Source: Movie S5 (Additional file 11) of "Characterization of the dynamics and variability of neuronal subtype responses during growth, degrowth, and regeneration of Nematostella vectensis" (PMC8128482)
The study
The authors change the body size of adult polyps by feeding or starving them, or cut them across the oral-aboral axis and keep the aboral piece. They count neurons labelled by an NvLWamide-like::mCherry transgene and test behaviour.

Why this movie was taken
It belongs to the behavioural tests on cut animals. One live individual is filmed 7 days after amputation of its oral part, in a single transmitted-light view; no fluorescent marker is shown. The caption does not give the cut position (most animals were cut at about half length), the size class or whether this animal carries the transgene. Cut animals were not fed during regeneration experiments, and no paralytic was used in behavioural tests. The caption gives a duration of 4 s and 100 frames/second, but the file has 123 frames, so the real time per frame is unclear. No clock or scale bar is visible.

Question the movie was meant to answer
What movements, if any, does the body column make at this time after amputation, and do they include peristaltic waves?

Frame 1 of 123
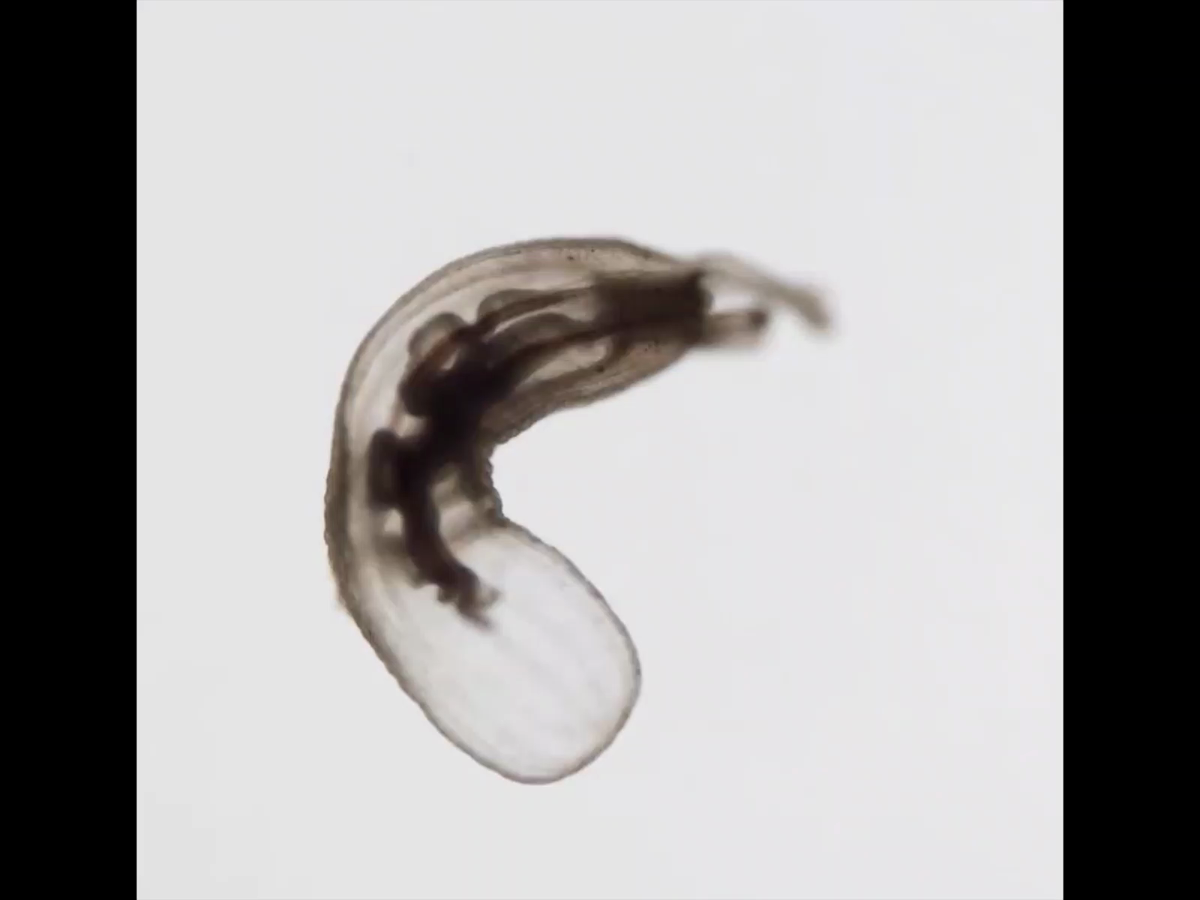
This is the aboral piece of a *Nematostella* polyp that, seven days after losing its oral end, has rebuilt a recognisable head. At least two short tentacles project beyond the mouth region, and a dense, tube-like structure just behind them is probably the new pharynx. From it hang the mesenteries, gut folds that carry digestive tissue, gonad and the longitudinal retractor muscles; their dense, convoluted parts end where the clear, rounded aboral end, the physa, begins.

The body is a two-layered, fluid-filled tube. From other work, ring muscles in the gastrodermis narrow the column and longitudinal muscles shorten or bend it (PMC4088927), each acting against the enclosed fluid. In intact polyps, a local ring contraction starts in the column and spreads aborally as a peristaltic wave, under control that probably involves neurons with nicotinic acetylcholine receptors (PMC6825365). The test is whether the regenerate can do this. A wave would show coordinated ring muscle wherever it runs, but would involve the rebuilt tissue only if it starts or passes there.

Now the column is sharply bent, with its wall wrinkled on the inner side, suggesting stronger longitudinal shortening there. Just aboral to the bend, the smooth physa is distended with fluid beyond a narrower waist. That could be a ring contraction caught mid-wave, or simply folding at the bend; one frame cannot show whether it travels.

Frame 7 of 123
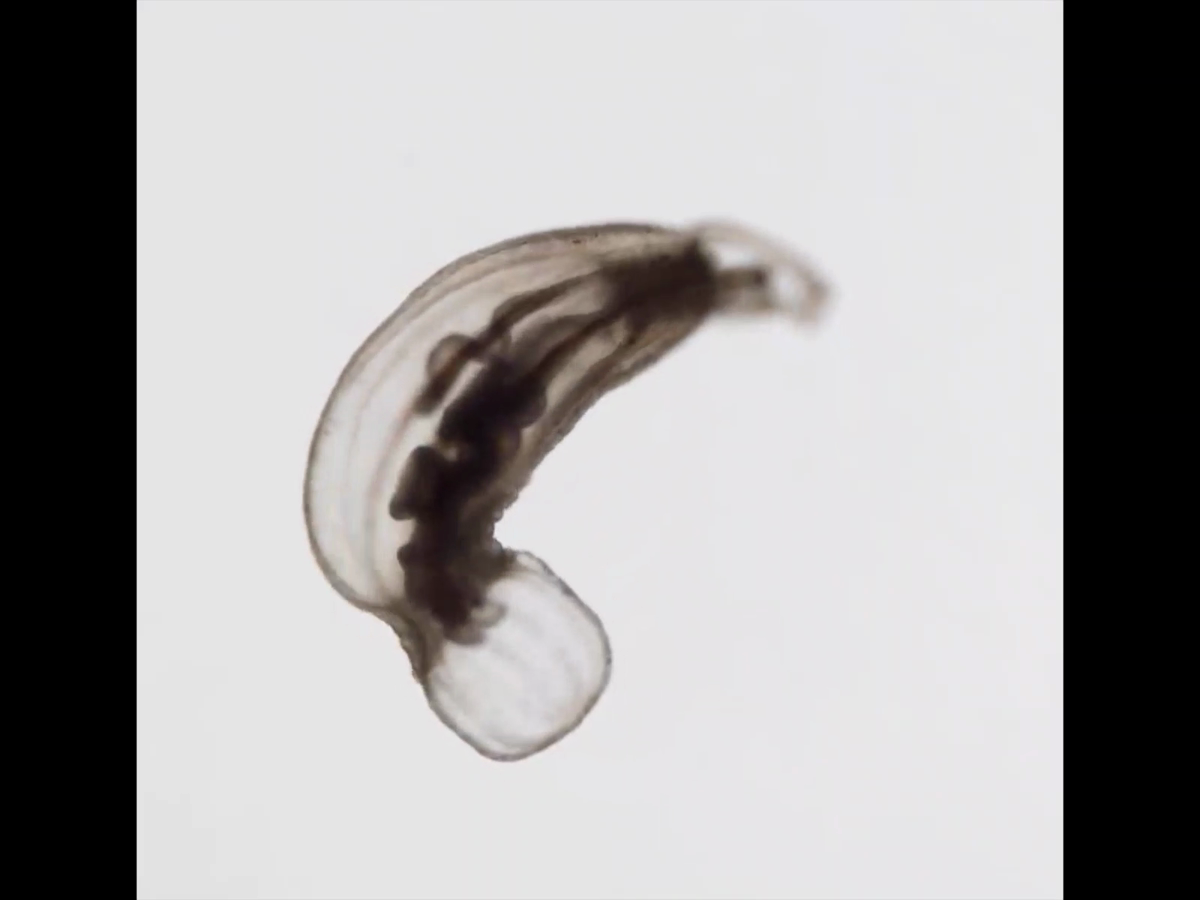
The regenerate is driving a ring of contraction toward its aboral end, which settles the earlier doubt: the waist travels, so it is a peristaltic wave and not just a fold at the bend. The thickened, wrinkled wall that marked mid-column on the outer side has shifted aborally and deepened into a sharp notch. The inner pinch has moved the same way, so both sides now close around the tips of the mesenteries.

Behind the wave the column relaxes and refills: its outer wall bulges, thins and smooths, and the inner wall straightens as the bend partly opens. Ahead of it the physa has lost roughly a third of its estimated volume but remains a broad, distended bulb. The animal's total volume, estimated from its outline, falls by only about 1%, so the fluid is probably squeezed orally past the mesenteries through a waist that has not sealed, with little lost through the mouth. Ring muscles probably fire in sequence along the gastrodermis, while longitudinal muscle may help shorten the physa.

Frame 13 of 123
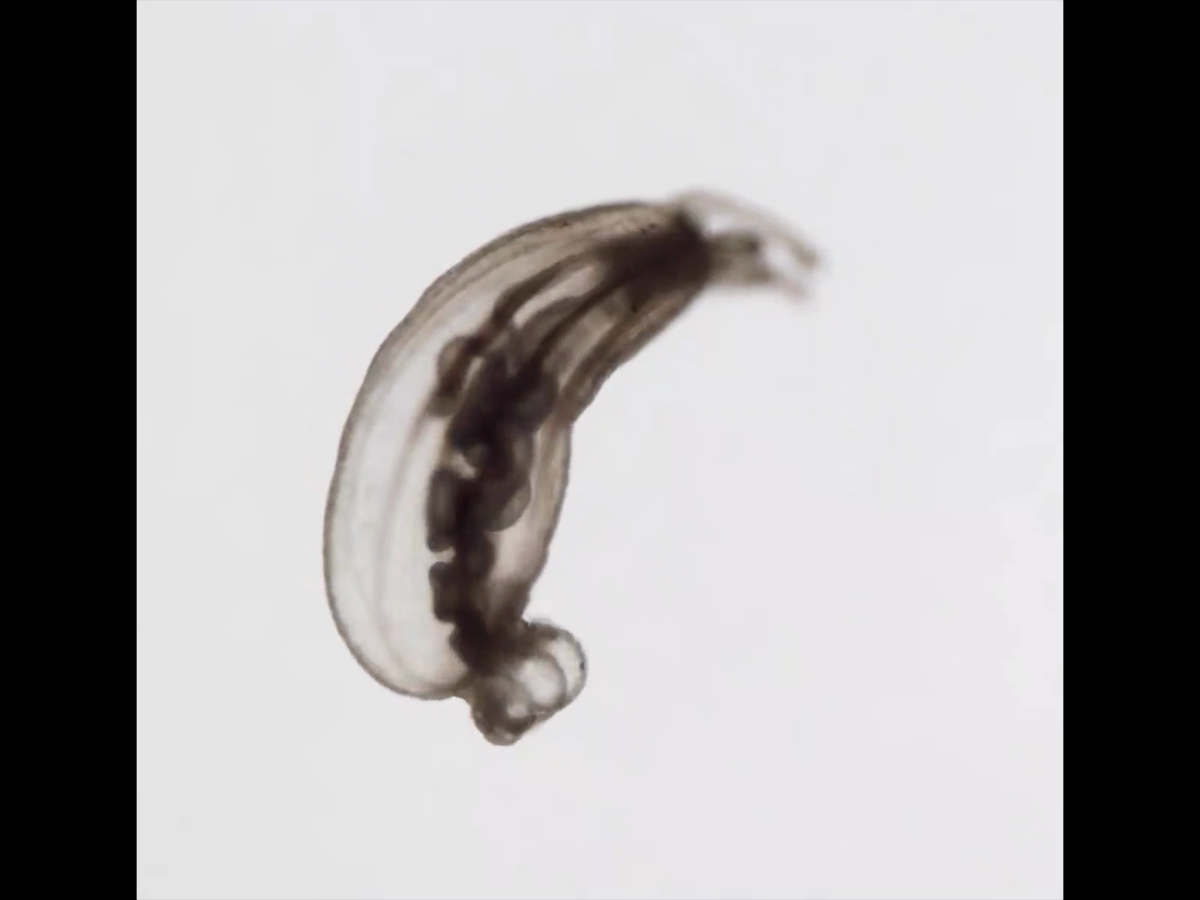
The contraction ring has almost run its course, reaching the aboral end and emptying most of the physa. The notch on the outer wall and the pinch on the inner wall advance together in steady steps, as expected if ring muscle is recruited in sequence around the whole circumference. Most of the physa's collapse happens now: the part beyond the ring drops from about a fifth of the body's estimated volume to well under a tenth.

The shrinking bulb divides along its lengthwise lines and puckers into small lobes, probably because the wall bulges between the lines where the mesenteries and their longitudinal parietal muscles attach, so shortening may be adding to the ring squeeze.

Behind the wave the inner wall smooths and lifts away from the mesenteries, opening a fluid space there, while the bend relaxes further. The outline's total volume hardly changes, which strengthens the case that displaced fluid moves orally within the gut cavity; any loss through the mouth is probably small. The tentacles show no clear swelling.

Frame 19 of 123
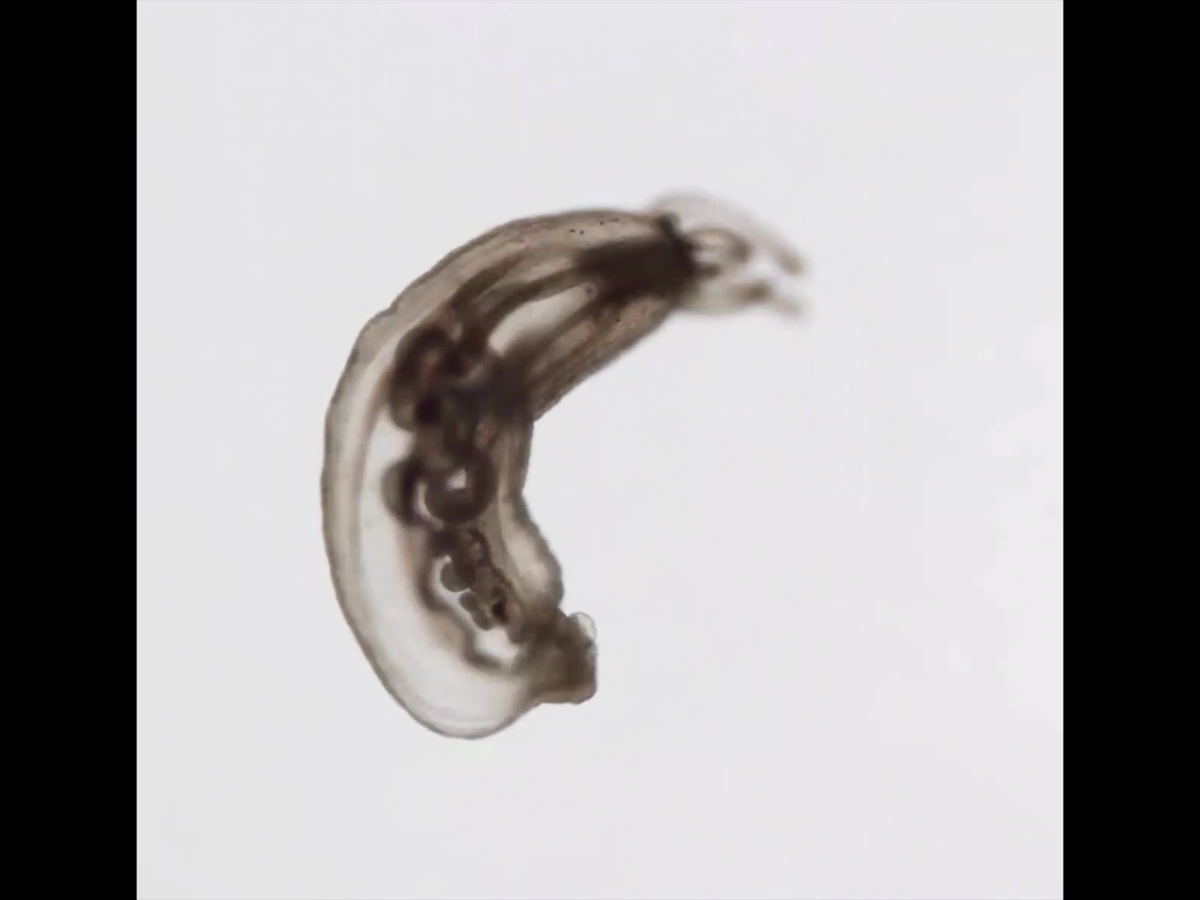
The contraction ring finishes its run by closing down the physa itself. The puckered lobes of the last note collapse into a short, opaque stub, leaving one small clear blister, so the tip tissue is now thickly bunched and nearly empty. The fluid-filled column follows right up behind it, its outer wall bulging further aborally, as expected if relaxation trails the ring. The physa has not begun to refill.

Meanwhile the bend, which had been easing, tightens again. The inner wall folds inward at mid-column, and late in the interval a shallow indentation appears on the outer wall farther orally. The mid-column also narrows. This could be the next wave starting before the physa recovers, or one-sided longitudinal shortening buckling the wall; only aboral travel of both indentations would tell.

The mesenteries spread into separate loops with fluid between them. Displaced fluid probably loosens them, although slight twisting of the body could also expose the loops. Such stirring would help mix gut contents.

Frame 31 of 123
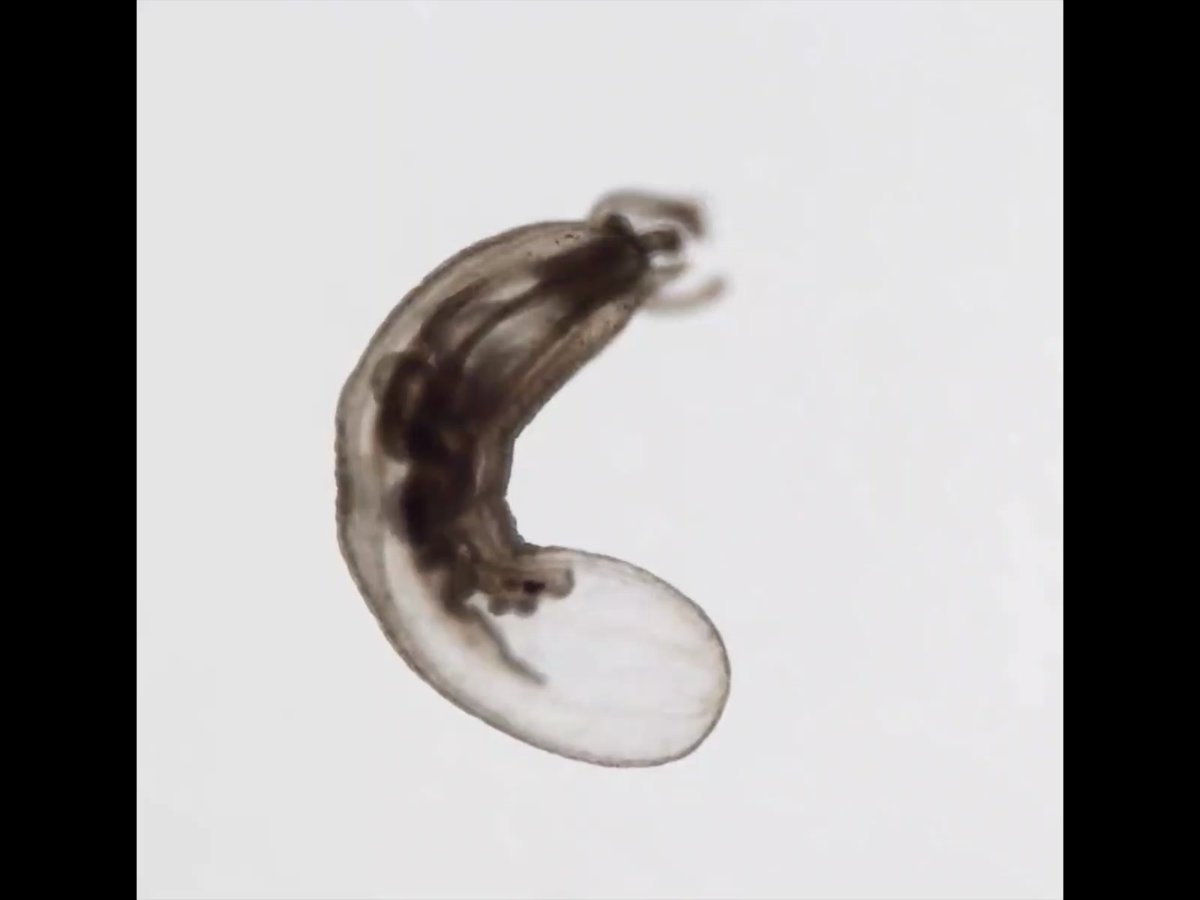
The physa relaxes and refills, resetting the regenerate for another squeeze. The opaque stub first loses its lobes, then opens from its oral edge toward the tip, leaving a shrinking cone that disappears last as the wall becomes smooth, thin and distended. This order fits relaxation following the first ring to the very end of the column.

The filling is probably driven by fluid pressure: the mid-column narrows at the same time, its mesentery loops crowd back together, and their aboral tips protrude into the enlarging physa. The outer-wall indentation also shifts aborally and broadens into a flattened, wrinkled stretch. This favours a second peristaltic wave over simple buckling, although the inner fold mostly deepens near the same place, so one-sided longitudinal shortening probably contributes to the bend.

The animal has returned close to its starting shape, suggesting a repeating cycle. Meanwhile the head draws back slightly and the tentacles curl, showing movement in the rebuilt oral end but not proving it is coupled to the wave.

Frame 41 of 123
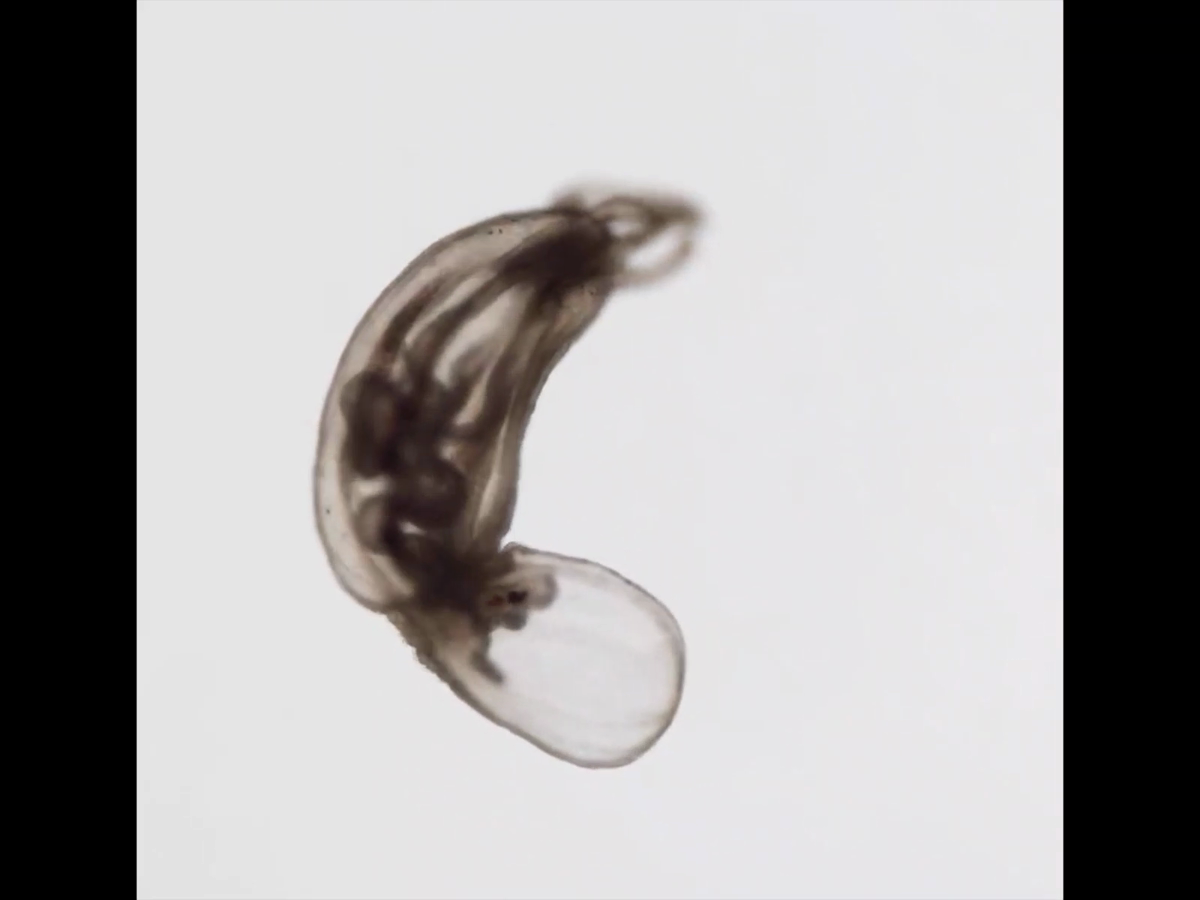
The regenerate is sending a second peristaltic wave toward its aboral end, confirming what the last note only favoured. The column first tightens in place: its waist narrows by about a tenth without moving much, and only in the last few frames does it travel aborally. On the outer side the wrinkled, contracted stretch slides aborally throughout and late on sharpens into a notch opposite the inner fold, which stays nearly fixed until its wrinkles gather and it too shifts. The outer side has the longer path around the bend, which may be why its contraction visibly travels farther; one-sided longitudinal shortening may also hold the inner fold in place.

Orally, the column relaxes: its outer wall bulges and smooths, its inner wall straightens, and clear fluid spaces reopen between mesentery loops. The physa begins to shrink only near the end, so its fluid probably has just started to pass orally through the closing waist, which bunches the mesentery tips.

The shape now best resembles that at frame 6, about 35 frames earlier, so ring muscle is probably being recruited repeatedly, with relaxation following each time. Two waves cannot establish a regular rhythm.

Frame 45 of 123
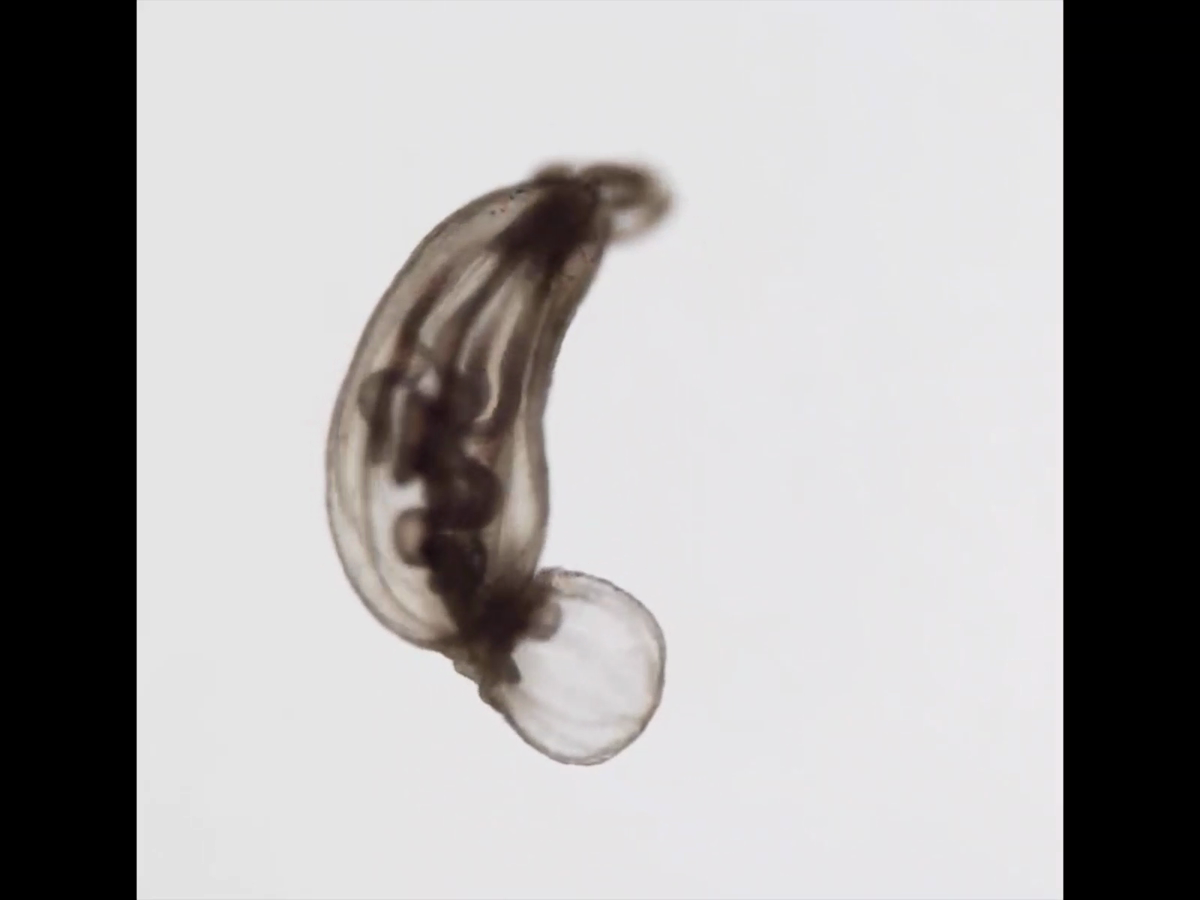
The second wave now runs from the column into the physa, squeezing it from its oral edge. The outer notch and inner pinch shift aborally together in small, even steps while the tip stays nearly still, so the physa changes from an elongated sac to a small round bulb. Ring muscle there is probably being recruited row by row; one all-at-once contraction would narrow the whole bulb. The remaining wall thickens slightly and wrinkles at its edge, as expected if its muscle is starting to tense or its tissue is bunching.

Orally, the column lengthens, its inner wall bulges just behind the ring, and clear fluid opens around the mesentery loops. This again fits fluid moving orally through an incompletely sealed waist. The mesentery tips are overtaken by the ring and gathered into it, leaving one rounded tip clearly protruding into the physa.

The bend opens and the head swings with it. The tentacles look shorter, but curling or tilting could explain that.

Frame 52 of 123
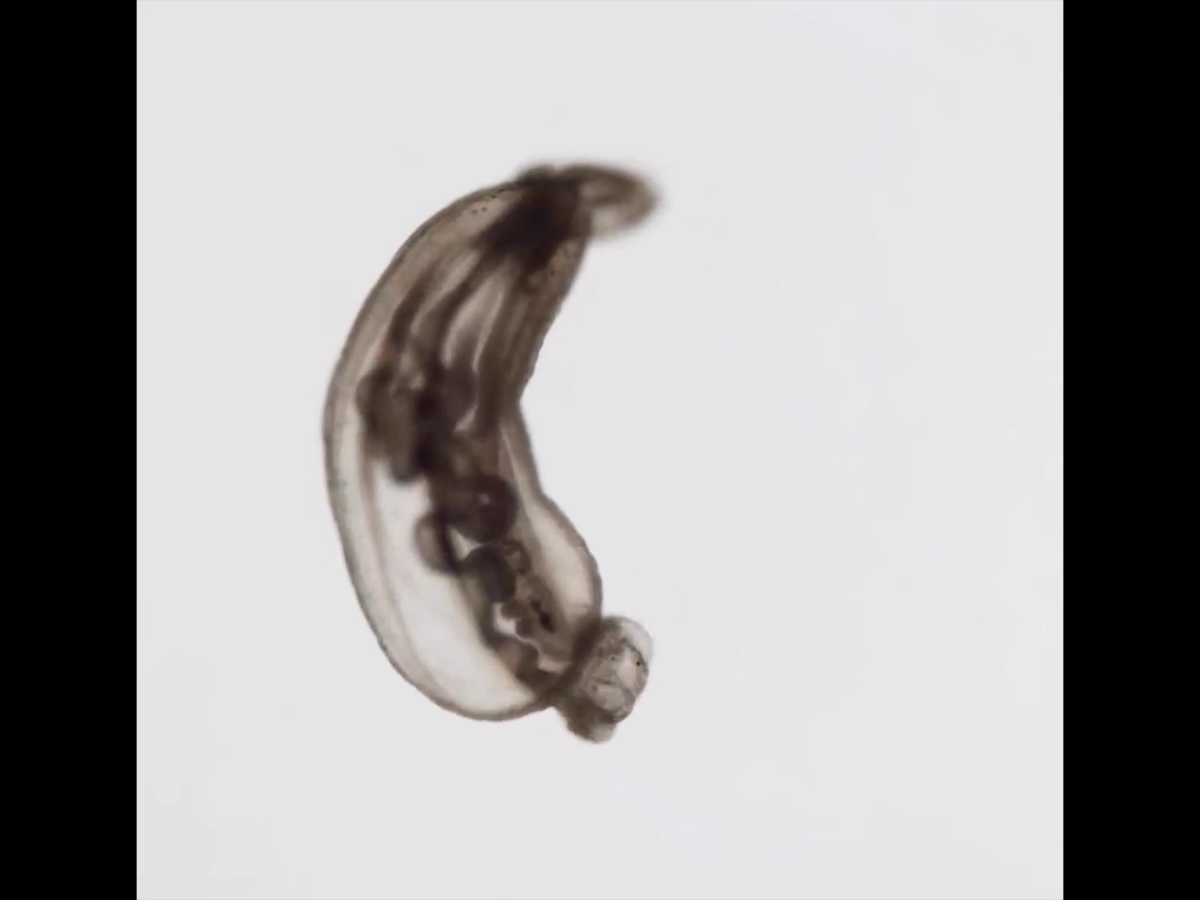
The second wave empties the physa, as the first did. The ring keeps closing aborally while the remaining bulb shrinks steadily. Early in the interval, while the bulb is still round and smooth-edged, a line running along it becomes a sharp inner contour with a translucent bulge beyond it. The wall is therefore probably already swelling into lobes between its lengthwise attachments, seen one behind another; by the end these pucker into several small lobes. The first wave did the same, so lobing is a regular part of emptying.

The mesentery tip that protruded into the physa disappears into the waist early on. The gathered tips then reappear on the oral side and loosen into separate loops with clear fluid between them, while the column bulges on both sides just behind the ring. Oral flow through the waist probably helps carry and spread them, along with relaxation of the wall around them.

Meanwhile the inner wall kinks more sharply at mid-column and the bend tightens again. A third wave may be starting there before the second ends, but the outer wall shows only a faint angle, so one-sided longitudinal shortening remains possible.

